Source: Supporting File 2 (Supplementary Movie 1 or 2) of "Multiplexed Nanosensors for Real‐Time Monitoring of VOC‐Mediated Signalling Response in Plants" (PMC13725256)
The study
The authors infiltrate near-infrared fluorescent carbon-nanotube sensors for H2O2 and salicylic acid (SA) into leaves of living pak choy (Brassica rapa subsp. Chinensis) and monitor them while the plant stands near other plants that constitutively emit volatiles (sweet basil, spearmint, or pak choy as control).

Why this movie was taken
It is the sweet basil condition, as labelled in the frames. A 3-week-old receiver plant sits in an aerated box; two potted sweet basil plants are placed beside it 15 min into the recording. Left panel ("ROS", purple to yellow): leaf area with the H2O2 sensor. Right panel ("SA", cyan): a separate area of the same leaf with the SA sensor. The panels are probably concentration maps calculated from sensor fluorescence, which is quenched by its target; no colour scale is printed. The clock runs from 00:00 to 02:14, apparently hours:minutes. No scale bar.

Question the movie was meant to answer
Do H2O2 and SA levels in the pak choy leaf change after sweet basil is placed beside it, and if so, when and where in the imaged areas?

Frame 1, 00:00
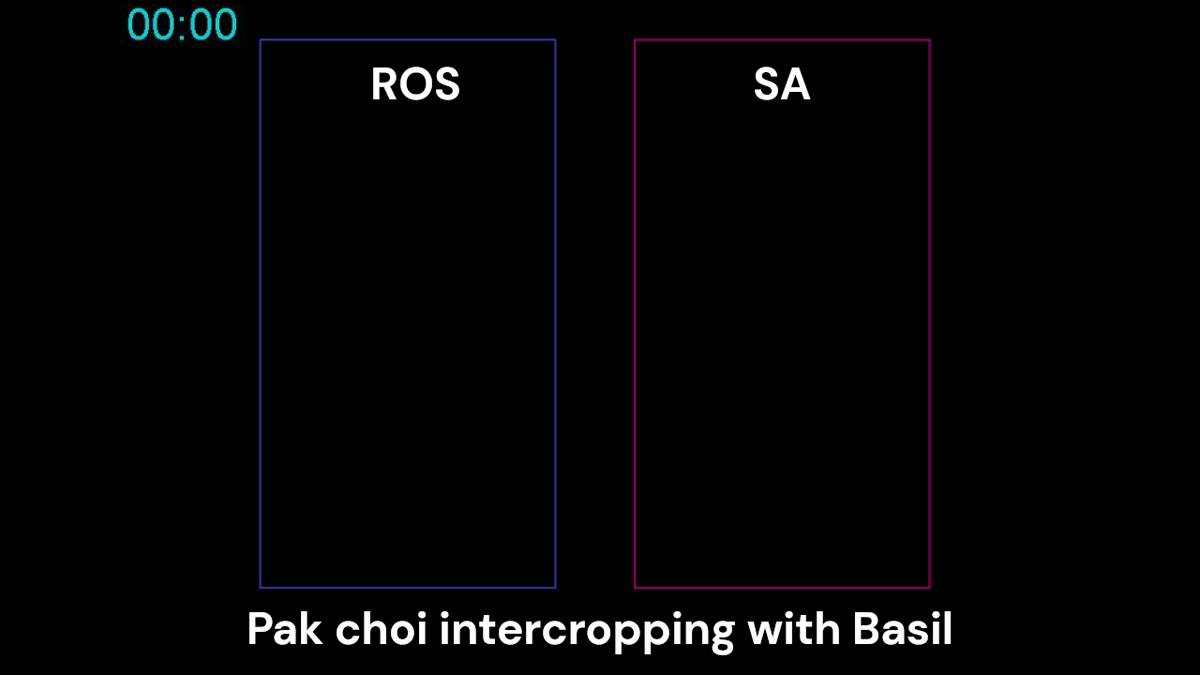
The system is a leaf of a living pak choy whose mesophyll holds carbon-nanotube sensors, one patch reporting H2O2 and a separate patch of the same leaf reporting SA. In plants generally, NADPH oxidases in the plasma membrane, together with cell-wall peroxidases, can raise H2O2 in the wall space within minutes, while chloroplasts and peroxisomes also make it inside cells and catalase and ascorbate-dependent enzymes remove it. SA comes largely from chorismate made in chloroplasts, and it adjusts defence gene expression, usually more slowly. The two signals can reinforce each other.

The experiment asks whether volatiles from undamaged basil, probably terpenoids and phenylpropanoids such as linalool and eugenol, trigger these signals. They would enter mainly through stomata and dissolve into mesophyll walls and membranes. How they would be sensed is open: in Arabidopsis, leaf aldehydes from wounded neighbours raise calcium in guard cells and mesophyll within a minute, but the three terpenes tested did not (PMC10582025).

At 00:00 the leaf is in its pre-exposure state, with basil due only at 00:15, and neither sensor patch shows any H2O2 or SA signal. Resting leaves contain some of both, so the empty maps probably mean no rise above a starting reference rather than true absence. Because the patches are separate, later comparisons can address timing, but not whether the same cells make both signals.

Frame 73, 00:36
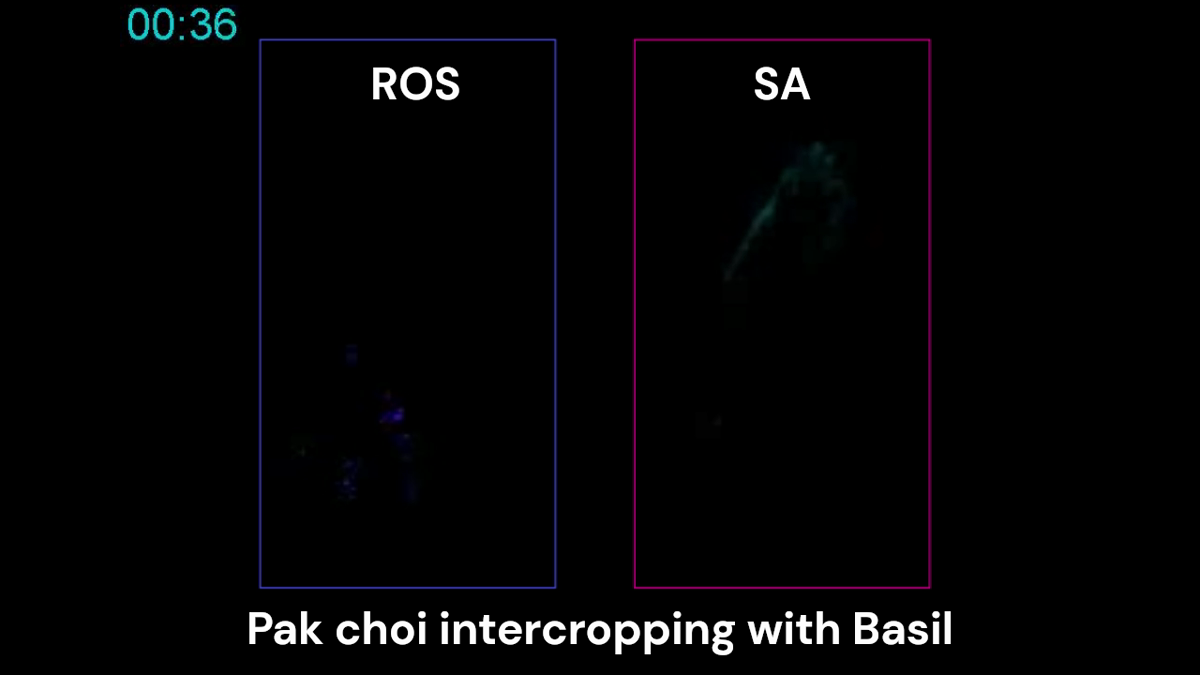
The leaf begins to respond only after basil arrives, and it does so locally. Both patches stay silent through 00:18. The first trace of SA appears at about 00:22, some 7 min after the basil was placed, and the first H2O2 focus at about 00:26, with two or three more by 00:30. By 00:36 both have strengthened but remain weak. SA extends along a narrow straight line with a broader, patchy area at one end, perhaps the margin of the infiltrated tissue along a vein, whereas H2O2 rises in scattered foci, probably small groups of mesophyll cells. A slight leaf shift would also show first at such a margin.

SA appearing first runs against my earlier expectation that it is slower. In earlier pak choi work with paired nanotube sensors, H2O2 rose within minutes and SA lagged, by about 22 min after strong light and 87 min after infection (PMC10997764). Display thresholds could still reverse an order this close. So fast a rise leaves little time for new biosynthetic enzymes; existing enzymes or release from stored SA conjugates are likelier. The foci may mark cells with active oxidases, or simply uneven sensor loading or volatile entry. The timing fits basil volatiles, but disturbance while placing the pots cannot be excluded here.

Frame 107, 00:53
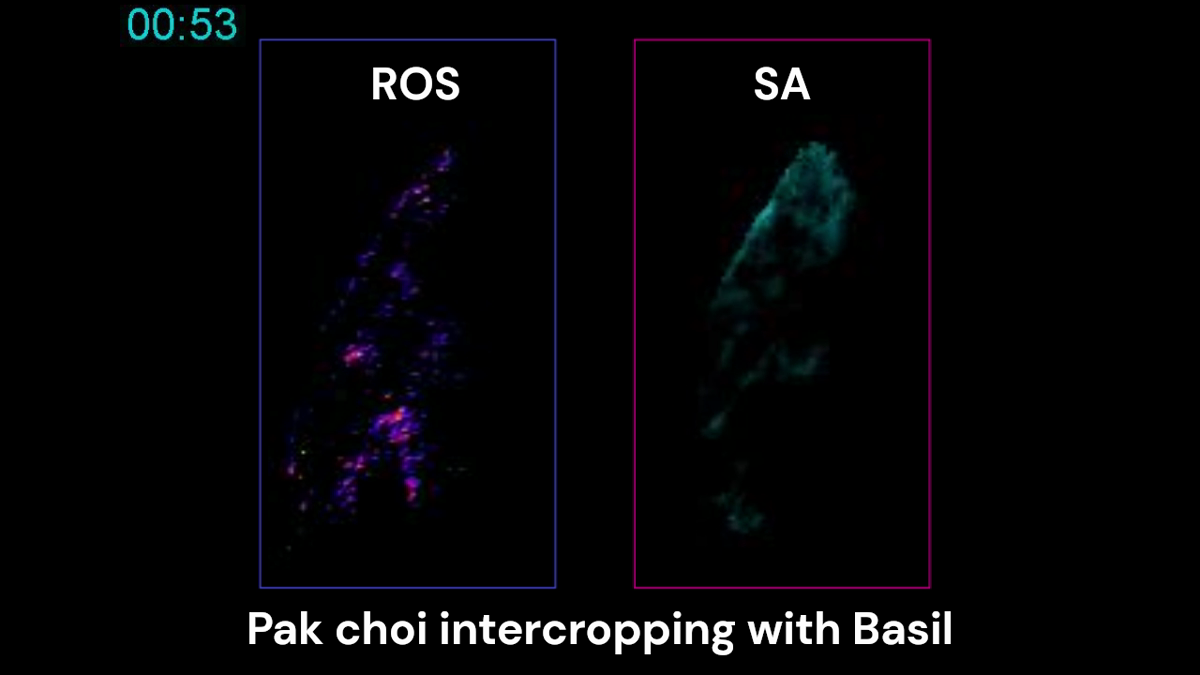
The leaf's response now strengthens and spreads through both patches, with no sign of shutting off. H2O2 builds slowly until 00:41, more than doubles between 00:42 and 00:44, then keeps climbing. The central and side foci are now the strongest, having overtaken the lower focus that appeared first, and a new one arose at the far end by 00:38, before much of the tissue between them responded. This favours many local sources, perhaps where volatiles enter or oxidases are most active, over a single cell-to-cell wave.

SA more than doubles over the same two minutes, stays highest where it began, and appears in separate islands. Its narrow line now borders a filled area, so it is the margin of the sensor-bearing tissue, whether or not a vein runs there. The shared step raises faint and strong tissue alike in two separate patches, which suggests a leaf-wide trigger, or a change in imaging or processing common to both.

Sustained H2O2 probably means production outpaces scavenging. After wounding, pak choi H2O2 rose and fell with a half-height width of only about 17 min (PMC10997764), so a brief handling disturbance looks less likely while this signal is still climbing 27 min after it began.

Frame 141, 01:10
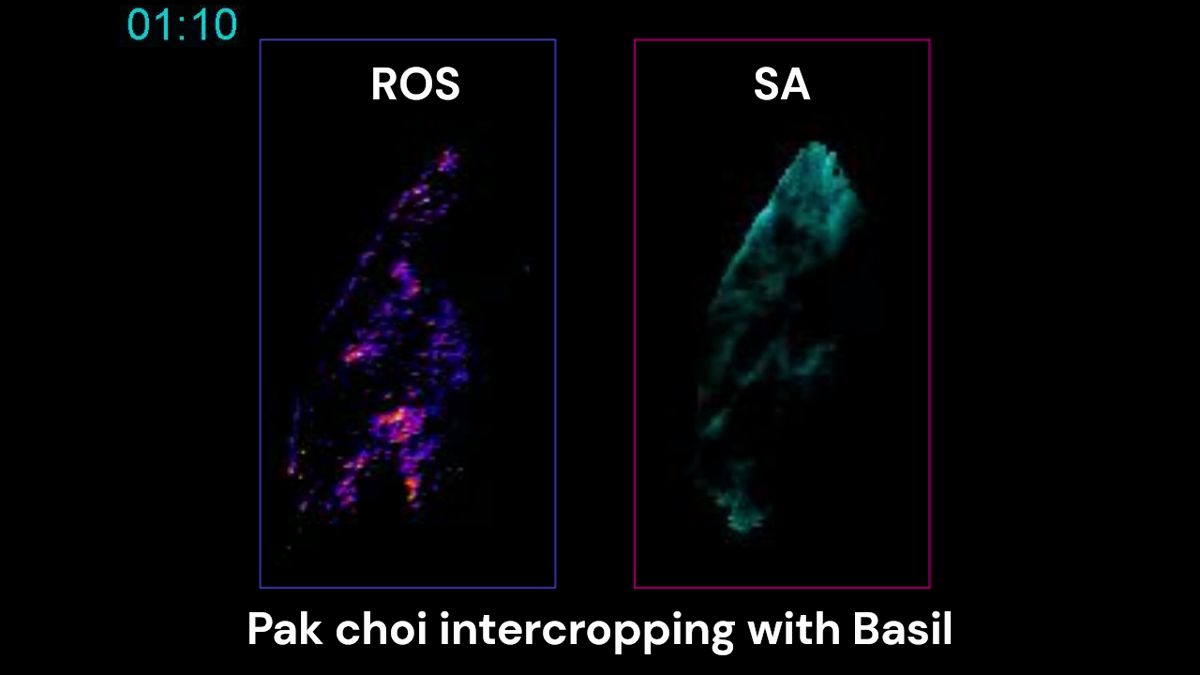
The leaf keeps raising both signals, without further jumps, 55 min after basil arrived. The area showing H2O2 roughly doubles between 00:53 and 01:10, so newly responding tissue contributes about as much as the strengthening of established foci, which stay in place. Weaker signal fills in between them and along one flank, clearest from about 01:01. No front crosses the patch. In earlier work on pak choi, stress-induced H2O2 waves travelled at about 0.1–1.2 cm per minute (PMC10997764), so this slow filling-in better fits many cell groups responding at different rates to continuing volatile exposure. Because H2O2 is removed quickly in tissue, fixed foci probably mean sustained local production, though uneven sensor loading could also fix them.

SA continues to rise most where it began, and its islands extend toward the main area, with the far end strengthening by 01:10. Enough time has now passed for newly made biosynthetic enzymes to contribute, perhaps reinforced by H2O2, but the maps cannot separate this from SA release. Neither signal has plateaued. Bleaching is an unlikely source of the climb, because nanotube fluorescence is very photostable (PMC6960995), but slow drift in the sensors' surroundings could mimic part of it.

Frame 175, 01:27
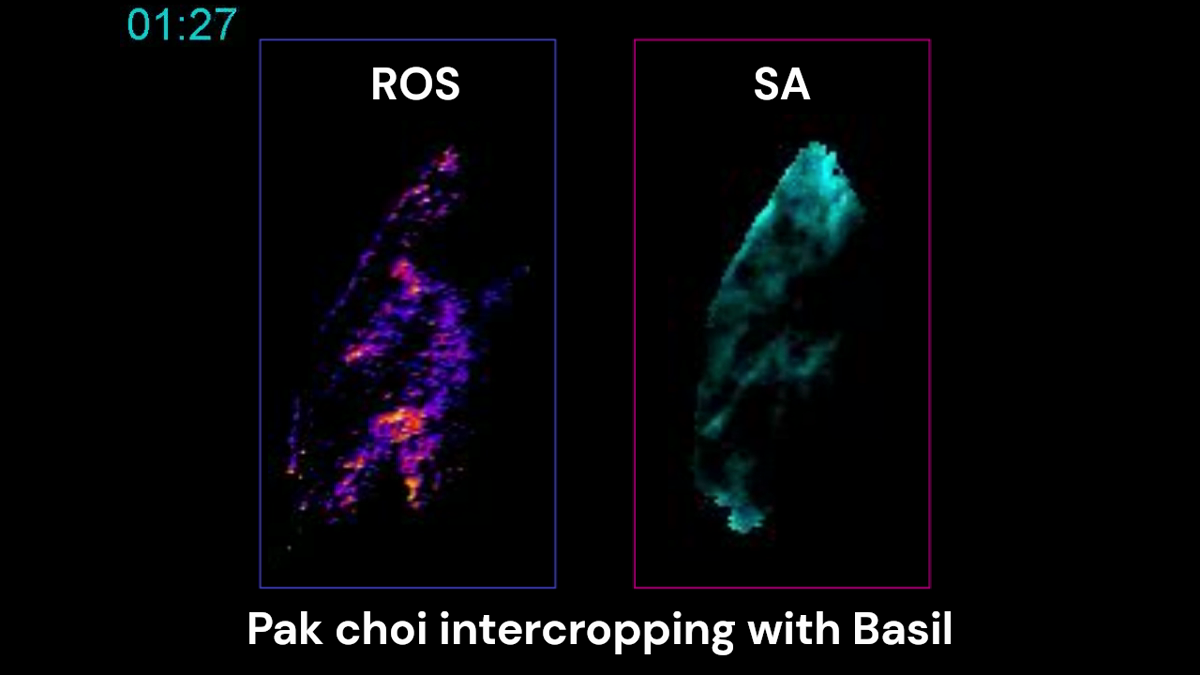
The leaf is still building both signals 72 min after basil arrived, and the H2O2 response is recruiting new tissue as well as deepening. Established foci strengthen, and the once-weak flank becomes a nearly continuous band joining the central focus. A faint strand also emerges beyond this flank from about 01:18, toward a point already weakly active at 01:10. It may follow a small vein or a tongue of infiltrated tissue; its gradual appearance suggests late-responding cells crossing the detection threshold rather than a travelling wave.

SA climbs steadily, highest at its original site, while its islands become linked along the margin. Its smoother pattern fits a longer-lived molecule that can spread between cells, whereas scavenging keeps H2O2 close to its sources, although sensor distribution could also explain the contrast. In other plants, SA can sustain H2O2 by restraining scavenging enzymes; such feedback is possible here, but separate patches cannot test it.

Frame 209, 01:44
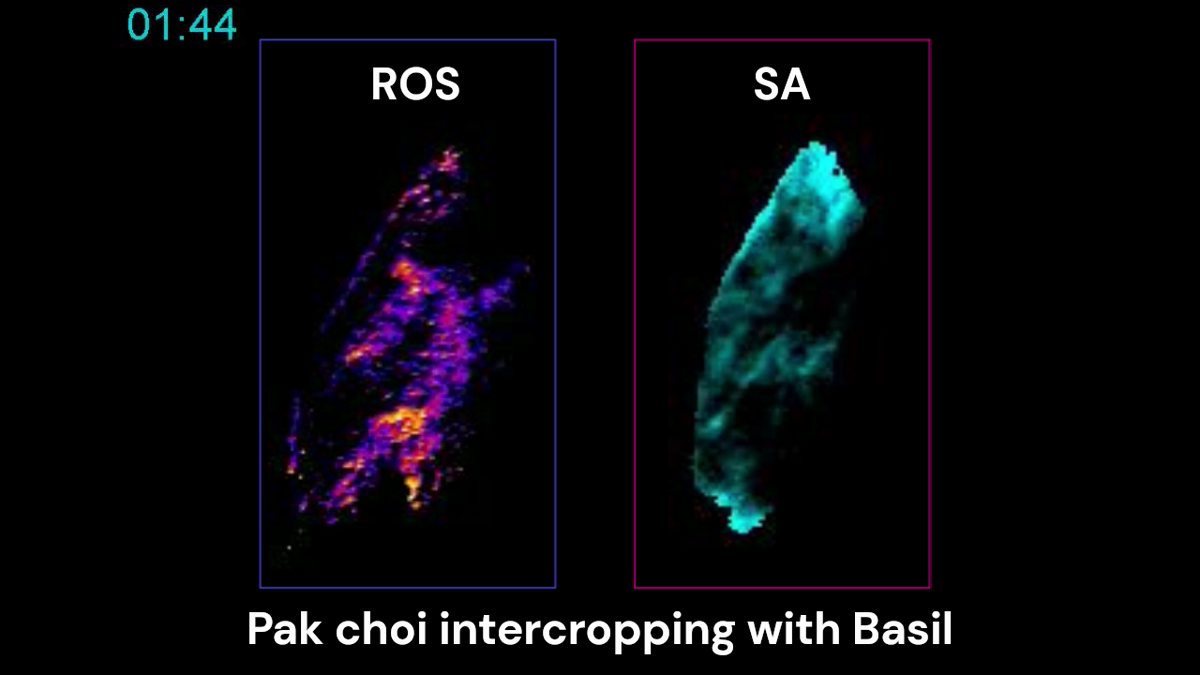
The leaf now adds SA at its fastest pace so far: 89 min after basil arrived, SA has risen markedly at the original site and at the patch's opposite end, with the steepest climb from about 01:31 to 01:39. The tissue between them gains only about half as much, so the differences across the patch widen. Spread alone would even them out, which weakens my earlier suggestion of free spread between cells and favours continued local production or release, or a higher sensor load at the ends. The inference is limited, because the tissue between started low and its proportional gain is as large. Part of the original site is already at the top of the display range, so a later apparent plateau there may not be biological.

H2O2 keeps rising at about its earlier pace. The central focus and the flank band intensify, and the faint strand fills in steadily along its existing path, again suggesting late responders rather than a moving front. The thin outer line and its end foci change little, so those cells may be nearing a balance between production and scavenging, or hold little sensor. The gradual climb fits continuing volatile exposure, though sensor drift remains possible.

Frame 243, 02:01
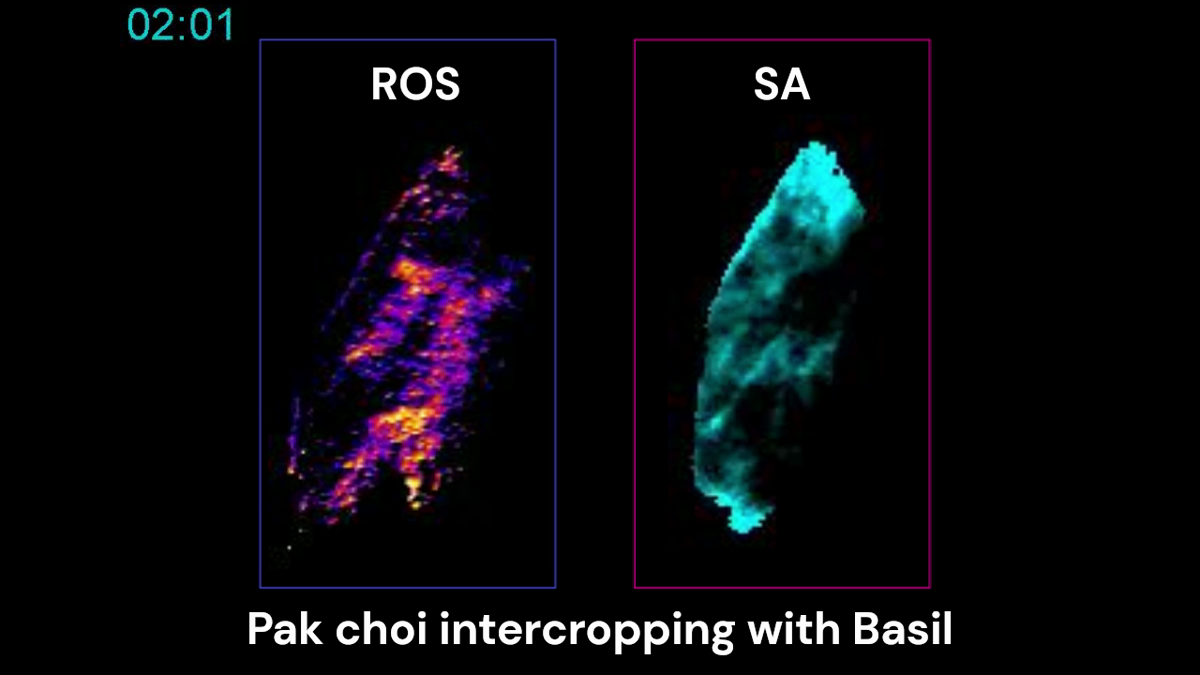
The leaf is still accumulating both signals 106 min after basil arrived, mostly in tissue that was already responding. H2O2 deepens along the flank band and at the focus where the band's upper end meets the inner tissue. The side strand thickens and strengthens most at its base, where signal nearly doubles, while its tip barely advances, again arguing against a travelling front. In earlier pak choi work, H2O2 after light, heat, wounding or infection peaked and began to recover within the first hour (PMC10997764); this longer climb would fit continuing volatile input. That earlier recovery was read with a nanotube sensor, so a slowly reversing sensor is a weaker explanation here if the same type was used.

SA fills more of the original site, and now part of the opposite end, at the display maximum, so its true rise there can no longer be judged. The tissue between the two ends has gained about 40%, an amount close to that at the ends, so the rise is no longer concentrated at the ends. Only a faint trace enters the dark gaps, which probably hold little sensor or weakly responding cells. The outer H2O2 line remains nearly steady, so the leaf's response stays uneven rather than uniform.

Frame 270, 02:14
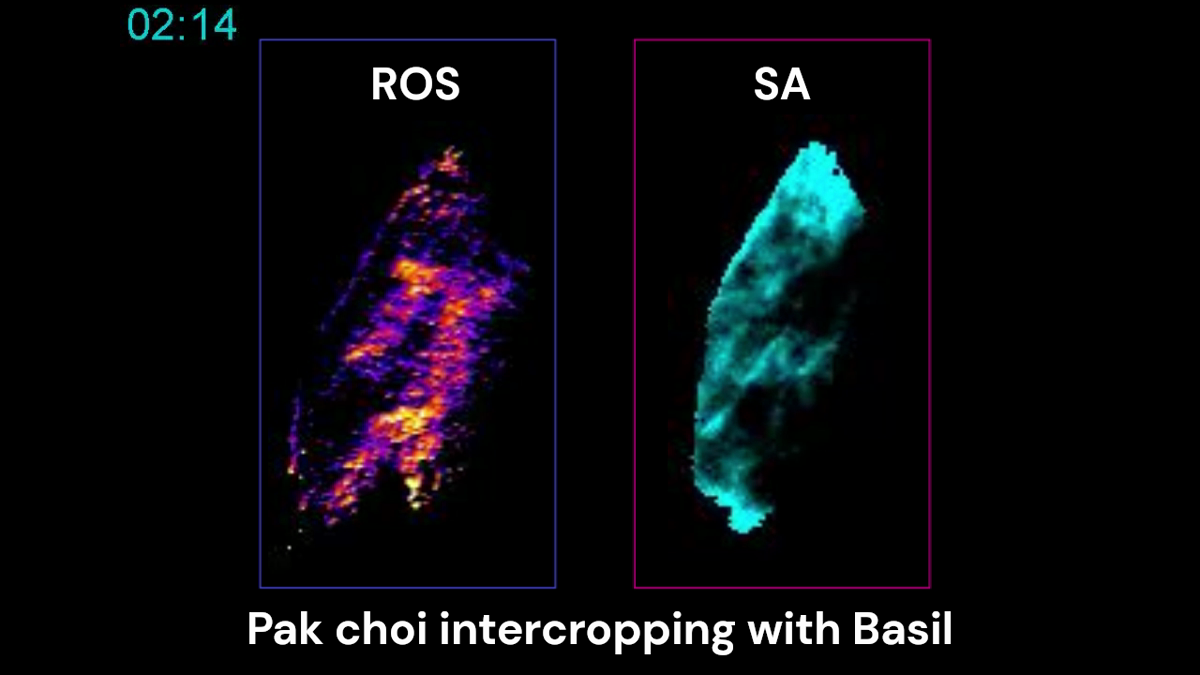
The leaf ends the recording, 119 min after basil arrived, with both signals still rising and H2O2 still recruiting tissue. Weak H2O2 signal gradually fills the formerly quiet zone between the upper foci and the flank band, nearly doubling there, so at least some of that tissue held working sensor and was simply late to cross threshold. The flank band and the lower foci strengthen further, by roughly 10–20%, while the central focus gains less. The upper part of the thin outer line barely changes, consistent with each cell group settling its own balance of H2O2 production and scavenging.

SA is not levelling off: outside the part already at the display maximum it climbs about as fast as in the preceding interval. The largest gains are now in the tissue between the two ends, especially along the margin, while the dark gaps persist. The apparent plateau at the original site is therefore probably the limit of the display.

Overall, both signals first appeared within about 11 min of basil placement and rose, unevenly, without visible recovery. Volatile perception is a plausible cause, but excluding handling or sensor drift requires the pak choi control.

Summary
The receiver leaf probably takes up basil volatiles through its stomata; its mesophyll would then make H2O2 through oxidases and raise SA by release from stores or by synthesis. The sensors report both, in separate patches of the same leaf. Neither patch showed signal from 00:00 to 00:18, spanning basil's arrival at 00:15. SA became faintly visible at about 00:22 and H2O2 at about 00:26. Both more than doubled together between 00:42 and 00:44 and then climbed steadily to the end. H2O2 began in scattered foci that stayed in place and strengthened; its area doubled between 00:53 and 01:10, a flank band joined the central focus by 01:27, and quieter tissue was filling in by 02:14. SA rose most at one end of its patch and strengthened markedly at both ends by 01:44. Parts of both ends reached the display maximum by about 02:01, while the tissue between them kept rising at an undiminished rate. No travelling front crossed either patch, and neither signal visibly declined. The pattern suggests many cell groups responding locally, at different rates, to a continuing stimulus, although uneven sensor loading could shape it too.

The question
Yes, both sensor signals rise after basil is placed beside the leaf. Both patches are blank at 00:00 and 00:18; SA appears by 00:23 and H2O2 by 00:26–00:30, and both are clear at 00:53. At 01:27 and 01:44, H2O2 is strongest in the central and lower foci, with the flank band strengthening, and SA at the two ends of its patch. Both are still rising at 02:14, when H2O2 has also spread into formerly quiet tissue. The movie answers when and where clearly, but only partly supports a true concentration change caused by basil: there is no printed scale, the baseline before basil is short, and the sudden shared step could come from imaging. The companion spearmint recording helps in part. Its SA also rises within minutes of 00:15, along a similar straight margin, but its H2O2 appears only at about 00:50. Timing that differs so much is hard to blame on pot handling alone, yet the early SA rise in both recordings could still be, and only the pak choi control would exclude handling and drift.

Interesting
First, SA becomes visible slightly before H2O2, about 7 min after basil arrived, and it also comes first, by about 30 min, beside spearmint. In earlier pak choi work with paired nanotube sensors, H2O2 came first and SA lagged by at least 22 min (PMC10997764). Early SA could mean rapid release from stored conjugates rather than new enzyme synthesis. Confidence is moderate that the order is unusual and low about its cause, because thresholds may differ and a small leaf shift could mark a patch margin. Calibrated traces, both sensors in swapped patches, and measurements of free and conjugated SA would test it.

Second, H2O2 foci hold their positions for over an hour while some quiet tissue joins late. Cell groups may differ in volatile entry, oxidase activity or scavenging. The fixed pattern is clear, but its cause is uncertain. Mapping a reference sensor and stomata over the same area, then applying an oxidase inhibitor, would separate these.

Third, H2O2 shows no decline over nearly two hours, whereas pak choi H2O2 after light, heat, wounding or infection began to recover within the first hour (PMC10997764). Continuing volatile input or SA-restrained scavenging could sustain it. A slowly reversing sensor is less likely, since that recovery was itself read with a nanotube sensor, but drift remains possible. I am moderately sure of the persistence, less of its meaning. Removing the basil midway, with sensor-reversibility controls in leaf tissue, would test it.

